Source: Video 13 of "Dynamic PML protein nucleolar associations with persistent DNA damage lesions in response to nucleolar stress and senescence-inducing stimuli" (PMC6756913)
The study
The authors expose human non-cancerous cells, mainly telomerase-immortalised retinal pigment epithelial cells (RPE-1 hTERT), to a senescence-inducing dose of the topoisomerase II inhibitor doxorubicin (0.75 µM). They use live and super-resolution microscopy to study how the protein PML associates with nucleoli.

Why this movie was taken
It belongs to the time-lapse series following individual PML structures in living cells that stably express EGFP-PML IV (labels PML). By its number, it should come from cells also expressing RFP-B23 (nucleolar marker), treated for 48 h and filmed after drug removal, in sessions of about 2-15 h or 24-34 h after washout. However, the frames show one grey channel, presumably EGFP-PML IV, with no visible nucleolar marker. It may instead belong to the related series of EGFP-PML IV cells filmed with doxorubicin present (sessions within 2-72 h), so the exact phase is unsure. Single small field, 97 frames; no clock or scale bar is visible, and frame interval and scale are not known.

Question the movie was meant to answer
What happens over time to the shape, position and brightness of a PML structure associated with a nucleolus?

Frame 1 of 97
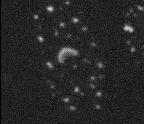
The cell's nucleus holds two forms of PML: about twenty compact nuclear bodies, and one arc near the middle that is probably wrapped around part of a nucleolus. PML is the scaffold of these bodies. It assembles through its coiled-coil region and SUMO-dependent contacts, and recruits proteins involved in stress responses, DNA repair and senescence. Normally PML stays outside the nucleolus, where RNA polymerase I transcribes ribosomal DNA and ribosomes are built. Doxorubicin poisons topoisomerase II, breaks DNA and disturbs rRNA synthesis. In other work on these cells, PML, most efficiently isoform IV, first collects around the nucleolar cap as a bowl; while RNA polymerase I stays inhibited, a bowl can protrude into a funnel or close into a balloon, and on recovery a funnel becomes a compact structure derived from the nucleolus [PMC11466457]. The movie asks whether such an association is stable or changes from one form to another.

At the start, EGFP-PML IV forms a smooth, open crescent several times longer than any nuclear body, so the PML is spread along a curved surface rather than packed into a ball, as expected of a bowl seen edge-on. Its hollow side presumably faces the nucleolus, but no nucleolar marker is visible to confirm this. Most round bodies are only about half as bright as the arc and only the brightest match it, yet their number shows that PML has not all been drawn to the arc. The separate cluster of bodies to one side probably belongs to a neighbouring nucleus.

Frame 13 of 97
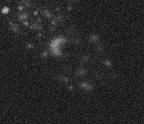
The nucleus turns as a unit and carries its PML arc with it. Through frame 9 the surrounding bodies largely keep their arrangement while the whole pattern rotates by about 30°, and the arc's hollow side swings in the same direction by about 35°. PML is therefore probably held on a surface fixed within the nucleus, presumably the nucleolus, rather than sliding around it. In other cells, cytoskeletal forces acting through the nuclear envelope rotate nuclei, which probably explains this too.

The EGFP-PML IV arc persists as an open crescent, without closing into a ring or breaking into bodies. The neighbouring nucleus moves closer and brings its own curved PML structure into view around frames 6-9, which supports the two-nucleus reading and shows that such associations are not unique to this cell.

By frame 13 the arc looks shorter and broader, but most bodies blur and dim at the same time and the arc's total signal hardly changes, so a shift out of focus, not loss or compaction of PML, is the likelier reason.

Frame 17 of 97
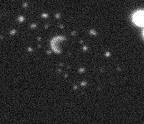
The PML arc keeps its crescent form, which supports a stable association with its presumed nucleolus. As the nucleus returns to focus, both the EGFP-PML IV crescent and the surrounding bodies sharpen, so the short, broad arc at frame 13 was indeed blur, not compaction. Its hollow side stays open and faces nearly the same way, with no closure into a ring.

The separate bodies are more mobile: opposite the arc's open side, a larger and a smaller body are apart at frame 15, touching by frame 16 and form a two-lobed pair at frame 17. PML bodies can fuse in other cells, but here the lobes remain distinct, and overlap at different depths is possible.

The neighbour's crowded signal gives way to fewer, sharper bodies, whose nucleus of origin is uncertain. A very bright, rounded object enters from outside; it is probably a dying-cell fragment or autofluorescent debris rather than a typical PML body, though saturation hides its structure.

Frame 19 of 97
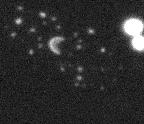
The presumed nucleolus still holds its PML cap while the nucleus around it reshapes or tilts. The EGFP-PML IV crescent keeps its open side and nearly the same orientation, but bodies across from that opening and those below it draw closer to the arc. This differs from the earlier whole-nucleus turning: the pattern is now partly compressed, probably because the nucleus deforms or tilts in the focal plane.

Individual bodies also shift relative to one another: the lowest pair swings from side by side to nearly stacked. The earlier two-lobed body looks like one compact spot by frame 19, without becoming brighter, so fusion is possible but overlap or loss of focus on one lobe explains it equally well. The small body beside one arc tip fades by frame 19; the arc does not visibly gain PML, so absorption is unproven.

The very bright object proves to be two touching rounded pieces moving in together, which fits apoptotic fragments or debris better than PML bodies.

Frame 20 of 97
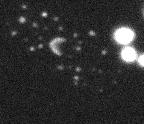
The nucleus turns again largely as a unit, by about 3-5°. Bodies above the PML arc, beside it and below it all shift around it in the same rotational sense and keep most of their spacing. The sharp bodies above the arc and on its convex side, whose nucleus of origin was uncertain, follow this turn too, so they probably belong to the same nucleus. This step shows little of the compression seen just before, which suggests brief deformation or tilt rather than progressive nuclear collapse.

The EGFP-PML IV crescent stays open and is carried along slightly, with no clear extension, closure or transfer of PML from nearby bodies. Its signal looks a little less even but its total does not fall, and several bodies dim or sharpen independently, so small depth changes explain this better than PML loss.

The saturated intruder continues inward and reveals a third rounded piece. A chain of such large lumps further favours apoptotic fragments or debris over PML bodies, though their identity remains unproven.

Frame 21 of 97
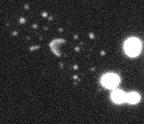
The PML cap holds its place while a few separate bodies move independently. The EGFP-PML IV crescent keeps its position, length and open side, and looks slightly crisper. Faint signal inside its curve would fit a bowl-shaped cap seen partly from above or below, though blur could also produce it.

On the convex side, two bodies that were clearly apart now lie end to end with a faint bridge. Farther out, a dimmer body has closed about half the distance to a bright one that barely moved. Because most neighbours hardly shift, whole-nucleus rotation cannot explain these approaches. Local chromatin movement probably can, although motion in depth may contribute. Contact is not yet fusion, as the linked pair stays elongated.

The saturated lumps now number at least four, one detached from a chain of three. Their displacement and rearrangement far exceed any PML body's movement, which supports loose fragments outside this nucleus.

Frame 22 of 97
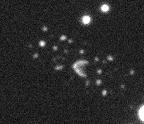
The whole nucleus appears displaced without disturbing its PML association: the crescent and nearly all bodies shift together. A jump this large and coherent could be cell movement, but a stage or crop shift is equally possible, so I would not infer migration.

Beneath that common shift the nucleus also deforms or tilts. Bodies below the arc move sideways farther than those above it and end up closer to it, a skewed pattern that rigid rotation alone cannot produce. The EGFP-PML IV crescent changes in step, with its lower limb looking longer and swung slightly toward the other. The cap therefore probably follows a deformable nucleolar surface; PML addition need not be invoked.

The linked pair on the convex side is now a shorter, elongated spot, which fits fusion in progress or overlap. The dimmer body has come no closer to its bright partner, so that approach was not sustained. The saturated lumps are rearranged again, with two small, separate ones above the nucleus, as expected of loose fragments.

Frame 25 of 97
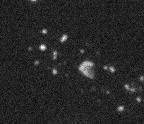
The PML cap now probably shows its face rather than its edge. The EGFP-PML IV crescent stays open through frame 24, then by frame 25 its hollow fills with textured signal almost as bright as the rim. Bodies beyond its open side move farther out at the same time, while those on the convex side keep their spacing, so the nucleus is probably stretching or tilting and turning a bowl-shaped cap toward the viewer. That strengthens the earlier bowl reading, although PML spreading over the presumed nucleolus could look similar.

On the convex side, the bright and dimmer bodies that had stalled do meet at frame 23, so that approach was only paused. Their joined form swings through vertical by frame 25 without rounding up, as expected of linked bodies or slow fusion. A second pair also comes end to end, keeping two lobes, and the earlier linked pair is now a compact spot, which favours fusion without proving it.

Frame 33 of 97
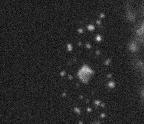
The nucleus relaxes from its stretched form, then turns sharply, and its PML cap keeps presenting a filled face that becomes more compact. By frame 26 the bodies beyond the cap's open side have swung back toward it, and by frame 28 those on the convex side have also moved in, so the earlier stretch was transient. The layout barely changes through frame 30. By frame 33 most bodies have then swung around the cap in one sense by roughly 50°, faster than the previous turn and probably driven again by cytoskeletal forces.

The EGFP-PML IV cap stays filled throughout: it narrows at frame 28, then shortens to a kite-shaped patch with one brighter edge by frame 33. Because this filling persists after the stretch relaxes, stretching alone cannot explain it. A bowl viewed face-on remains plausible, but the cap may really be spreading over or closing around a shrinking nucleolus. No nearby body visibly merges with it.

At frame 33 hazy signal borders this nucleus on one side, probably a neighbouring cell's PML at another depth.

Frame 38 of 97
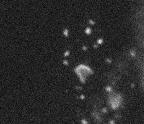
The PML cap opens up slightly again, which argues that its earlier filling was mainly a change of view. The EGFP-PML IV patch stays filled through frame 35, then a bright rim sharpens along two sides and by frame 38 a dimmer hollow begins to show between them. A bowl tilting on a deformable nucleolus explains this reversal more simply than PML closing around a shrinking one. Tilt may not be everything, however: the cap's outline is also about 15% larger than at frame 33, so PML may be spreading too.

The nucleus meanwhile deforms rather than turning rigidly: on one flank one body moves outward while two others close most of their gap. Several bodies also pair up. Two at the far end become one elongated spot by frame 34, two below the cap do so by frame 37, and a dim body gradually reaches a bright one by frame 38. Clustering or early fusion fits; overlap in depth is not excluded.

The haze along the flank gives way at frame 38 to a cap-sized patch with blurred bodies around it, probably a PML structure of the neighbouring nucleus arriving at another depth.

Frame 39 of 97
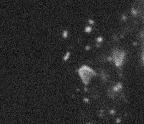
The neighbouring nucleus slides past this one, while this nucleus and its PML cap barely move. The hazy patch has travelled more than two cap lengths along this nucleus's flank, and at least two small bodies farther out appear to have shifted by about the same amount, as one nucleus carried along by its cell would. A stage shift would have moved both sets of bodies, so this is probably cell migration. It also supports reading the patch as the neighbour's PML structure, out of focus at another depth.

Within this nucleus, the two bodies on one flank that had been closing their gap now touch and form a two-lobed rod. Local chromatin movement or nuclear deformation probably brought them together; fusion is not shown.

The cap's hollow dims less clearly against its rim, consistent with slight tilt or defocus. A faint spot lies just beyond its narrow tip, but budding cannot be inferred, because faint bodies were already nearby.

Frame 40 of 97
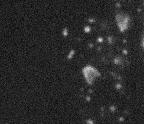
The neighbouring nucleus keeps sliding along this one. Its hazy PML patch moves about two cap lengths farther in the same direction, and several fainter bodies around it appear displaced by a similar amount. Continued coherent travel strengthens the cell-migration reading. A two-lobed spot on that flank seems to resolve into one body that stays and one that moves off, so it was possibly an overlap of bodies from two nuclei at different depths. That is a caution for the other "pairs" near this border.

Within the first nucleus, the PML cap, the two-lobed rod and a dim body between them shift together toward the neighbour's side by about a quarter of the cap's length, while the bright bodies at the far end barely move. Deformation or tilt of the nucleus, perhaps from contact with the passing cell, would explain this better than free movement of the cap.

The cap's rim and hollow are clearer again, supporting the tilt or defocus explanation. The faint spot beyond its tip remains separate, and the rod remains two-lobed.

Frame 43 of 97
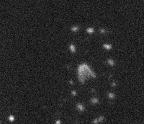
The nucleus turns again and draws in along one side, carrying its PML cap with it. Bodies above, beside and below the cap move around it in one sense by roughly 15-20°. The bodies below also come closer to it, so compression or tilt accompanies the rotation. The neighbour's PML patch has left the field by frame 41, consistent with continued cell migration.

The EGFP-PML IV cap turns the same way and by frame 43 is a notched, two-limbed fork around an open side. Returning to an open form argues further against irreversible closure around a shrinking nucleolus; the filled phase was probably mostly a tilted view of the bowl. The fork is not simply the old crescent again, though: it is broader, thicker-walled and dimly filled between its limbs, so PML probably now covers more surface or the bowl is seen at a new angle.

A dim body reaches a bright one at frame 42, and they remain one elongated spot at frame 43, so they are joined or overlapping but not rounded up. Two fainter bodies nearby may have done the same. The rod shortens and swings past vertical against the nuclear turn, so its lobes move locally; early fusion or tilt could explain the shortening.

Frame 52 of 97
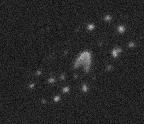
The nucleus makes another fast turn and carries its PML cap with it. Bodies above the cap swing around it by roughly 45°, nearly all by frame 47, then the layout mostly holds; bodies below turn less, so some deformation or tilt accompanies the rotation. A burst followed by a pause fits intermittent cytoskeletal forces on the nuclear envelope.

The EGFP-PML IV fork turns by about the same angle and keeps its two limbs and notched open side, so PML still seems anchored to the presumed nucleolus. The fork also broadens while its brightest parts dim and its total signal stays level, as if the same PML were spread over a wider surface; slight defocus could contribute. There is no closure or compaction.

On one flank, a dimmer body approaches a brighter one and seems to circle it, far exceeding the nuclear turn. They join by frame 49, part slightly at frame 51 and touch again, so contact here is reversible, or partly overlap in depth. The two-lobed rod stays elongated through frame 49 but is rounder by frame 52: probably fusion, though an end-on view is possible. Very bright lumps again graze the edge of the field at frames 44-45 and 48, still unidentified.

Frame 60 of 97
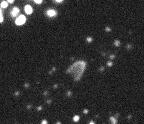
The nucleus makes a smaller turn, about 10°, mostly by frame 55, and again carries its PML cap along. Bodies at one end also spread farther from the cap, so some stretch or tilt accompanies the turn. The EGFP-PML IV fork turns the same way and keeps a brighter rim, a notch and a dimly filled hollow, much as before. It also grows slightly longer along its own axis while staying as broad, so the cap may be extending, though a changing tilt could look similar. It neither closes nor compacts.

On the flank, the pair that had touched separates clearly by frame 55 and stays apart. That contact was therefore association or overlap, not fusion.

Another nucleus probably enters from below from frame 56. Its brighter bodies travel coherently and independently of this nucleus, as expected if its cell is migrating and expresses more EGFP-PML IV.

Saturated lumps reappear at frame 58, at least eight by frame 60. Many separate, similarly rounded spots could also be oversized PML bodies in a strongly expressing cell, so the debris reading is less secure.

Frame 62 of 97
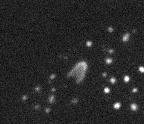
The entering nucleus sweeps past this one in a sudden burst. Its bright PML bodies keep nearly the same spacing and shift together by about two cap lengths between frames 60 and 61, several times farther than in the step before, then almost as far again by frame 62, confirming one nucleus carried by a moving cell. One passes right beside a dim body of the resident nucleus at frame 61 and leaves it behind, so nearness here is not interaction. Two large, rounded, textured EGFP-PML IV structures trail in at frame 61, probably its own PML-covered nucleoli. They have left the field by frame 62, as the common shift predicts.

The resident nucleus turns a few degrees and deforms slightly. Its PML cap lengthens a little, becomes narrower, and its notch looks deeper, though dim signal still fills much of the hollow; a tilting bowl fits, and so does a bowl beginning to draw out. Two separate bodies at the far end meet by frame 61, and their two-lobed form swings toward vertical without rounding up, so they are joined or overlapping, not clearly fused.

The saturated lumps leave by frame 62, independently of this nucleus; their identity stays open.

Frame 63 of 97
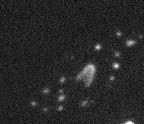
The resident nucleus keeps its PML cap through a displacement that carries the cap and nearly all its bodies the same way. As at frame 22, a stage or crop shift could explain this as well as cell movement. A smaller deformation lies beneath it: bodies on the cap's convex side lag while those on the opposite side keep pace, so the nucleus shortens or tilts slightly. The EGFP-PML IV cap keeps its length, orientation, notch and dimly filled hollow, with a slightly crisper rim, so PML shows no closure or compaction.

The passing nucleus has gone: all its bright bodies vanish together, while a dim resident body among them remains. Resident bodies stay in focus, so its continued fast migration out of the field explains this better than PML body disassembly, though its exit falls between frames.

Away from the cap's convex side, a two-lobed body becomes rounder and two neighbours line up with it. A far pair stays elongated but swings toward horizontal, so its lobes remain joined or overlapping. A saturated lump reappears, still unidentified.

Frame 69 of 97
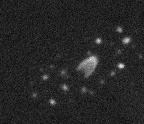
The nucleus turns by about 6°, between frames 66 and 67, and shortens along its length, again carrying its PML cap. Bodies on the open side draw toward the cap, while the brightest one on the convex side barely moves. The EGFP-PML IV fork turns in the same sense, becomes longer and broader and fills more evenly but keeps its notch. A bowl turning toward the viewer would fit the filling; its slow lengthening along the same axis also fits PML extending over more of the presumed nucleolus.

At the far end of the open side, two bodies give the strongest fusion sequence so far: they approach steadily, touch as an elongated spot at frame 68, then form one round body at frame 69, brighter than either was and holding about as much signal as the two together. Fusion is likely, though stacking in depth remains possible. A dim body also reaches the cap's apex by frame 66 and stays beside it, without visible absorption. On the convex side, a faint body moves from near a brighter one toward the cap; it was already faintly separate, so fission is not shown.

The saturated material appears as large confluent masses, then leaves by frame 68, favouring cell debris over oversized PML bodies.

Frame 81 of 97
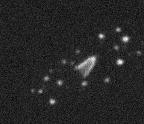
The PML cap tapers from a broad fork into a pointed cone while the nucleus stays relatively quiet. From frame 73 the EGFP-PML IV limbs stand out against a dimmer hollow, the cap narrows, and the apex becomes pointed by frames 79-81. Its outline is now clearly longer than wide. In other work on these cells, PML bowls protrude into funnels while RNA polymerase I remains inhibited [PMC11466457], and a tapering cone open at one end is what such a change should look like. It is therefore probably a bowl becoming a funnel, though no marker reports the nucleolus and tilt or squeezing could contribute. The cap's total signal is also near its highest, but the brightest bodies are brighter too, so focus or expression may explain much of this. The cap swings slightly upright at frame 79 and back by frame 81, with no lasting turn.

On the convex side, a dim body disappears as the nearer bright body elongates at frame 70; that body rounds up by frame 75 and stays single. A second dim body approaches the farther bright one at frame 73, joins it end to end at frame 74 and leaves one brighter body at frame 75. Fusion is likely in both, though overlap in depth is possible. At the far open end, the body formed earlier stretches again around frames 71-74, so its fusion may not have been complete; it then takes in another dim body and is single and brighter by frame 77.

The body below moves closer to the cap's lower limb by frame 75 but remains distinct. The dim body at the apex fades without a visible gain by the cap, so absorption is still unproven.

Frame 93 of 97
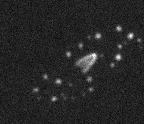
The nucleus rocks rather than making a lasting turn, and its PML cap keeps the form of a tapered cone. By frame 85 bodies on opposite sides of the cap have swung several degrees in one sense and the far convex-side bodies have moved outward; by frame 93 most have swung back. Bodies above the cap brighten while others appear below it, so tilt probably brings different depths into focus.

The EGFP-PML IV cone stays long and narrow, with a shallow notch and a bright apex. Its hollow looks only slightly more filled from about frame 87, within the range that rocking and focus could produce. The persistence of the taper through this rocking favours a real funnel-like shape over a passing view of the bowl. The cap's total signal slips by roughly a tenth while the brightest bodies do not dim, so some loss or movement out of focus is possible.

At the far open end, a faint pair becomes one elongated spot by frame 85, joined or overlapping. On the convex side, two dim bodies travel in: one climbs the flank step by step from frame 91 to lie beside the nearer bright body at frame 93, the other closes on the farther bright body. Both can be followed as separate bodies during the approach, so they are newcomers rather than pieces splitting off.

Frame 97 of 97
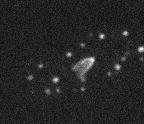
The PML cap makes its most convincing contact yet with a separate body. Its lower limb lengthens toward the nearest body below, a faint bridge forms by frame 95, the body sits beaded on the limb's tip at frame 96, and by frame 97 the two form one tapering tail. Exchange or incorporation of EGFP-PML IV is possible, but overlap in depth could look the same. The faint body at the apex also touches and disappears by frame 96, without a clear gain by the cap.

The nucleus meanwhile shears or tilts: bodies at its two ends swing about 10-15° in one sense, but those above the cap shift little and the cap does not turn with them. This deformation may have brought limb and body together.

On the convex side, a dim body joins the farther bright one at frame 94 as an elongated spot. The pair looks more compact by frame 97, but it has reached the edge of the field, so fusion cannot be judged.

The movie ends with the cap open-ended, tapered and asymmetric: its association with the presumed nucleolus has persisted, without completed closure or compaction into a ball.

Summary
Doxorubicin damages DNA and disturbs rRNA synthesis; in other work on these cells, PML then gathers on nucleolar caps as bowls, which can protrude into funnels or close into balloons [PMC11466457]. Here, EGFP-PML IV forms one large cap, presumably on a nucleolus, among about twenty separate nuclear bodies. Times are frame numbers, because the interval is unknown.

The cap begins as a thin open crescent (frames 1-24), probably a bowl seen edge-on. It shows a filled, compact face (25-37), then reopens as a broad notched fork (by 43) whose outline is about 40% larger than before by about frame 60. From then on it narrows and lengthens into a tapered, pointed cone (79-97), most likely a funnel. The notch never closes after frame 43. The nucleus turns in bursts, notably frames 1-9, 30-33 and 43-47, and usually carries the cap with it, so the cap is probably anchored within the nucleus. Neighbouring nuclei pass around frames 38-41 and 56-63. Separate bodies approach, touch, and part or apparently fuse (68-69, 73-77). By frame 97, the cap's lower limb has joined a small body or overlaps it.

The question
The movie answers the question partly. The PML structure persists throughout, keeps a central place among the bodies and largely moves with the nucleus. Tilt probably explains the early change from crescent to filled face (frames 24-25), but not all that follows: outline and length grow steadily and stay grown, through several turns and changes of view. The best reading is a bowl that extends and becomes a funnel, without closure into a ring or compaction into a ball. The cap's total EGFP signal is roughly half as high again around frames 69-81 as at the start, then slips a little; the brightest bodies brighten by about 40%, so focus, expression or merging may explain most of that rise. Without a visible B23 signal, the nucleolar association is inferred; without a known interval or treatment phase, neither rates nor recovery from the drug can be judged.

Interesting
First, the bowl-to-funnel change. The cap's length grows by about 40% from its compact phase (32-37) to the late cone (80-93), while its width first grows and then shrinks. In other work this form accompanies continued inhibition of RNA polymerase I [PMC11466457], which would mean the nucleolus is not recovering here. Moderate confidence in the shape change, low in its cause. Test: fast 3D imaging with B23 and an RNA polymerase I marker, measuring covered area and total EGFP-PML IV.

Second, the cap may exchange PML with nuclear bodies. A body touches the limb and merges into a tail at frames 95-97, after earlier contacts without clear gain by the cap. Low confidence, because overlap in depth is possible. Test: photoconvert PML in one body and follow it into the cap, with 3D tracking.

Third, the nucleus turns in bursts separated by pauses, carrying the cap. Turning is fairly certain; its cause is not. Cytoskeletal forces are likely, and contact with passing cells may contribute. Test: label the nuclear envelope and cytoskeleton, inhibit dynein, myosin II or LINC coupling, and compare isolated with crowded and untreated cells.

